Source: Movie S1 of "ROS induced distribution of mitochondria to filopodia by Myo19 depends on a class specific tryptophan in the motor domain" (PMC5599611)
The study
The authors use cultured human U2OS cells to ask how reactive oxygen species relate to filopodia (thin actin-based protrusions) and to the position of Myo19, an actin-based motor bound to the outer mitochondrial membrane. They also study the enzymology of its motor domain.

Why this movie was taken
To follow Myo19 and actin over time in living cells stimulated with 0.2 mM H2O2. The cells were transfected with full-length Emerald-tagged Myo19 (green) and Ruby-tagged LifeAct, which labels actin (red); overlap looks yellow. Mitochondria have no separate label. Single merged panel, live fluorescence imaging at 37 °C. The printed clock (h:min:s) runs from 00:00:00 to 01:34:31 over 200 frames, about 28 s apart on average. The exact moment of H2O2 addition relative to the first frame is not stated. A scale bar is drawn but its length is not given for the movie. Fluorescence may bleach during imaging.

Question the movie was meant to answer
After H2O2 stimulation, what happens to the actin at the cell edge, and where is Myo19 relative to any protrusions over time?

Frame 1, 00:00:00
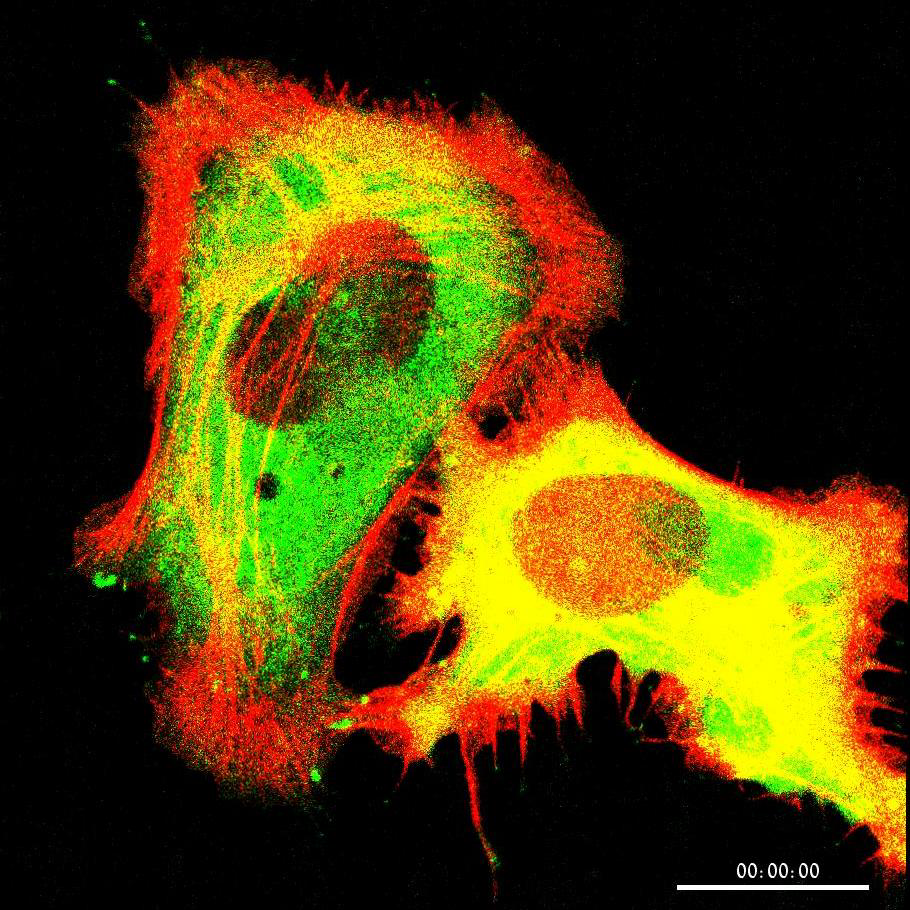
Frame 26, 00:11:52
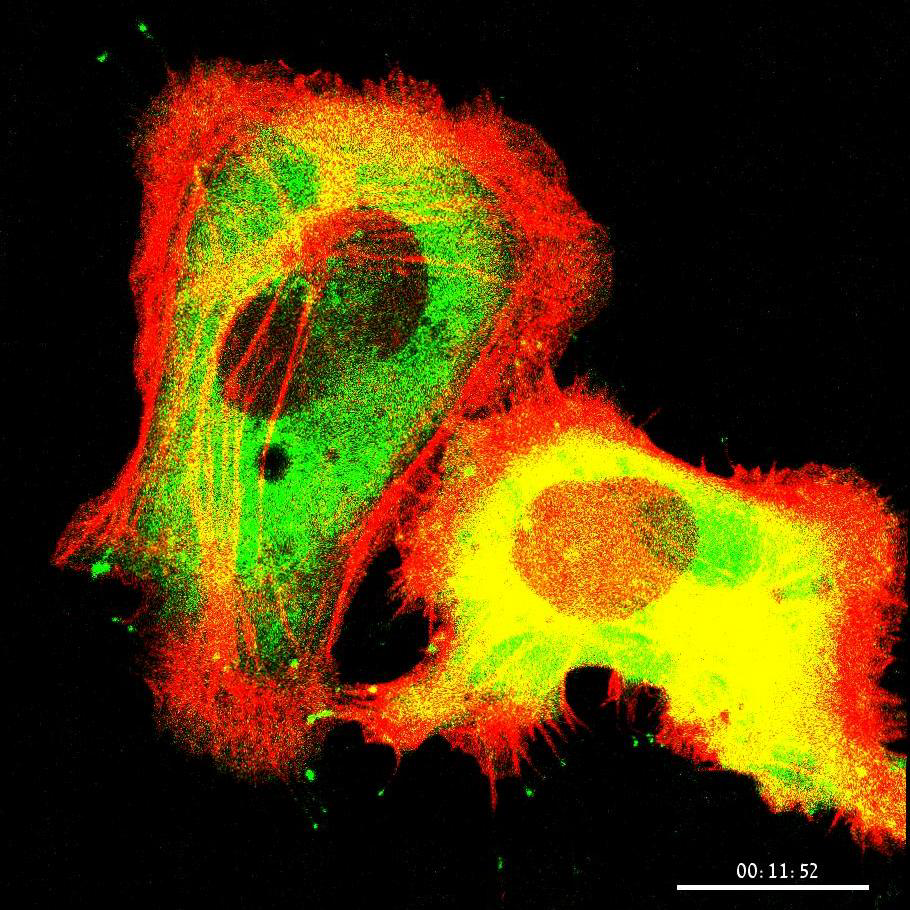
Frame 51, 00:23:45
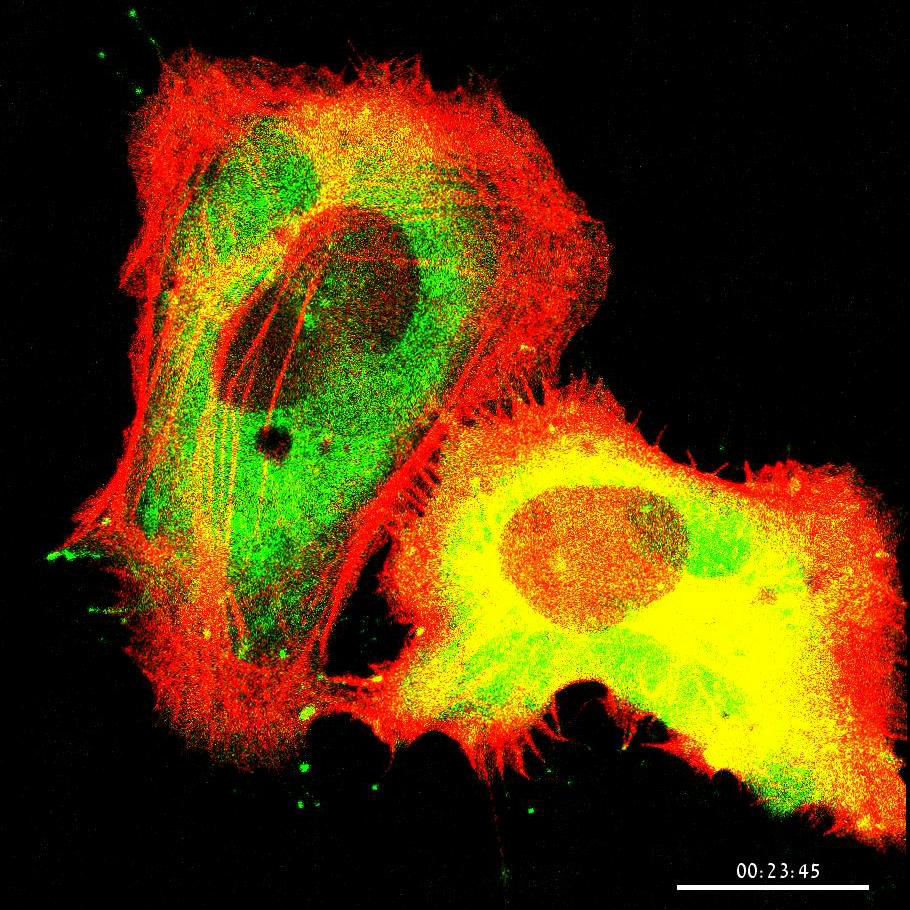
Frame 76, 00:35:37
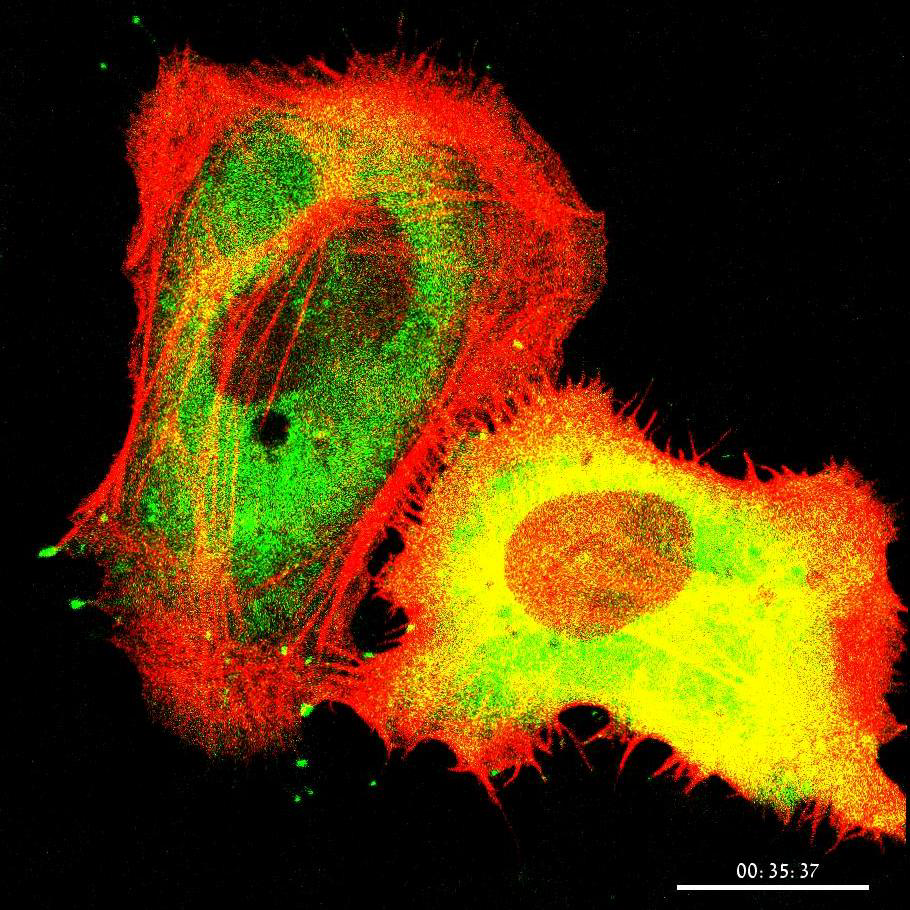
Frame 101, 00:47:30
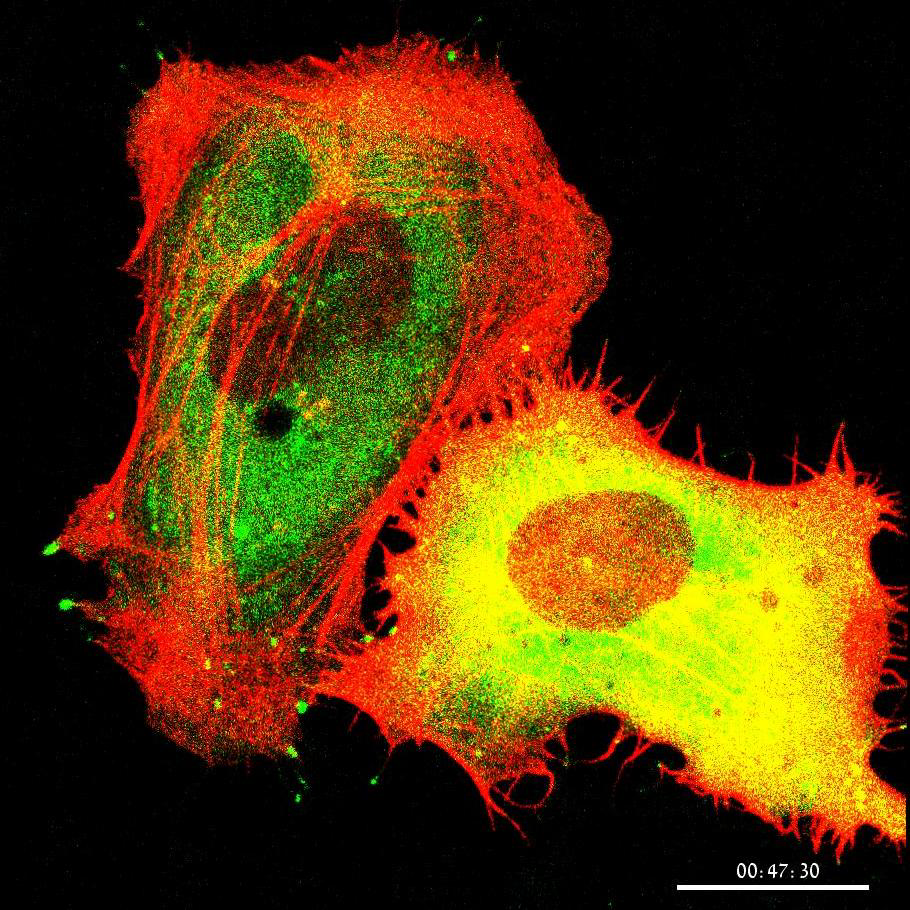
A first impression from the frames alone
A Myo19 patch streams to the tip of an actin process that is not growing, then condenses and stays there. Seen: the Myo19 patch lags behind the LifeAct tip until about frame 40. It then stretches into a streak, reaches the tip by about frame 52 and rounds up into a terminal patch. The actin tip stays nearly still, and this precedes most of the cell's filopodia. Inference: the patch moves relative to the bundle, so tip growth is not pushing it out. The sequence of long wait, fast run and retention suggests a switch-like engagement with the track, or a membrane pulse. The tip-directed motor makes this plausible (established), but motor action is not shown.

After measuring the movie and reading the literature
Waiting Myo19 patch runs to a non-growing tip
In one cell, one bright patch of the mitochondrial motor Myo19 waits behind an actin process for about 19 minutes, then moves about 4-5 micrometres to its tip in about 8 minutes and stays there although the process is not lengthening; the cause is untested, and the paper's own Figure 3a and text already show and describe this wait-then-move behaviour.

Three limits come first. This is one event in one cell of one recording: Movies S2 and S3 are crops of S1. The movie has no mitochondrial marker, membrane dye or motor-dead Myo19, so the cause is untested. And the one timing test I could run went against a purely motor-driven account.

Myo19 is a myosin bound to the outer mitochondrial membrane. In the left cell's lower outer corner a bright Myo19 patch sits in a thin sheet below a tapered actin bundle. For about 19 minutes it stays near the same place while changing shape. At frame 42 a tongue appears on its outward side. Over about 16 frames the patch stretches, breaks, moves about 47 pixels (43 after drift, or 4-5 µm on an inferred scale) and rounds up at the tip. Mean speed is about 10 nm/s. It is held there, and later moves inward with the process.

The actin tip does not advance in this period, in 3 of 3 ways of measuring it; it retreats, by an amount that depends on the correction. It had grown earlier, before frame 25. So the first reader's observation holds, and tip growth cannot be carrying the patch.

The reader missed the sheet. It starts shrinking before the tongue and ends 38-49% smaller. I first held that the tongue came first; the finer measurement does not support that, and I raise retraction to about 35%. Motor transport stays the best account, at about 55%, because the patch moves outward while the margin moves inward, and because a weaker streak reaches the neighbouring lower process while cell area there grows. Outside this movie, motor mutants fail to reach tips and single Myo19 molecules run toward tips, though at 200-260 nm/s, far faster than this patch. A 'switch-like engagement' is not supported: one event, and an earlier tongue at frame 13 was withdrawn.

The source paper shows this very patch in Fig. 3a, behind the tip at 20:18 and on it at 27:04, while its kymograph is of the lower process. Its text says filopodia form and Myo19 then moves to their tips, and that Myo19 pauses first. Figs. 1, 2 and 4 are still images.

What remains is a measured detail: slow arrival at a tip that is not growing, with the sheet shrinking around it. The finding is real, but its main content is already in the source paper, so I score it low.

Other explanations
1. Sheet retraction or membrane tension slides or squeezes the patch to an anchored tip, about 35% (raised after). For: the sheet starts shrinking before the tongue and is 38-49% smaller at the end; the actin tip retreats then. Against: the patch moves outward while the margin moves inward; the lower run happens while local cell area grows.
2. Tip growth carries the patch, under 3%. No advance in 3 of 3 tip settings.
3. Drift, splice or focus, under 2%. Specks jump about 4-5 px against 47 px; no splice at frames 40-63.
4. Extracellular debris or migration-track remains moved by the cell, about 5%. For: the patch is at the outer margin at frame 1, and green specks lie off the cells. Against: it makes tongues within the sheet and leaves fragments in the cell.
5. A new patch appears at the tip as the old one fades, under 3%. A continuous kymograph track joins them, though about a third of bright mass is lost.

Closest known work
Nearest: PMC5599611 (source; opened). Same event in Fig. 3a and S2, same wait-then-move claim. Left as new: only numbers for the upper patch (about 10 nm/s, tip not advancing, sheet shrinking), 1 event.
PMC9065997 (opened, passages): single Myo19 molecules move toward filopodial tips in living cells at about 0.2-0.26 µm/s; Myo19-coated mitochondria at about 28 and 62 nm/s on demembraned cells. Same direction, faster, other preparation.
PMC9929473 (opened, passages): Myo19 ensembles carry quantum dots over micrometres at about 390 nm/s, in vitro.
PMC5599584 (opened, passages): companion paper; proposes a switch between crosslinking and movement set by ATP/ADP, the published form of the 'switch' idea; not tested on this patch.
Not opened: Shneyer et al. 2016, J Cell Sci (citation); PMC5077179 and PMC11527427 on Myo10 (search results).

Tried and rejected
Tip growth as carrier: rejected, 3 of 3 tip settings. Drift: rejected with fixed specks, although a 4-5 px jump coincides with the start. Whole-field registration gave shifts up to 16 px over the movie but is affected by cell shape, so not used. My own first claim that the tongue came before most of the sheet loss: withdrawn, it depends on threshold and the loss starts earlier. Independent repeat: none, S2 and S3 are crops. A clean first switch at frame 40: weakened by the tongue at frame 13. Positive control: the same kymograph shows the lower patch moving with its growing process, the case the authors plot.

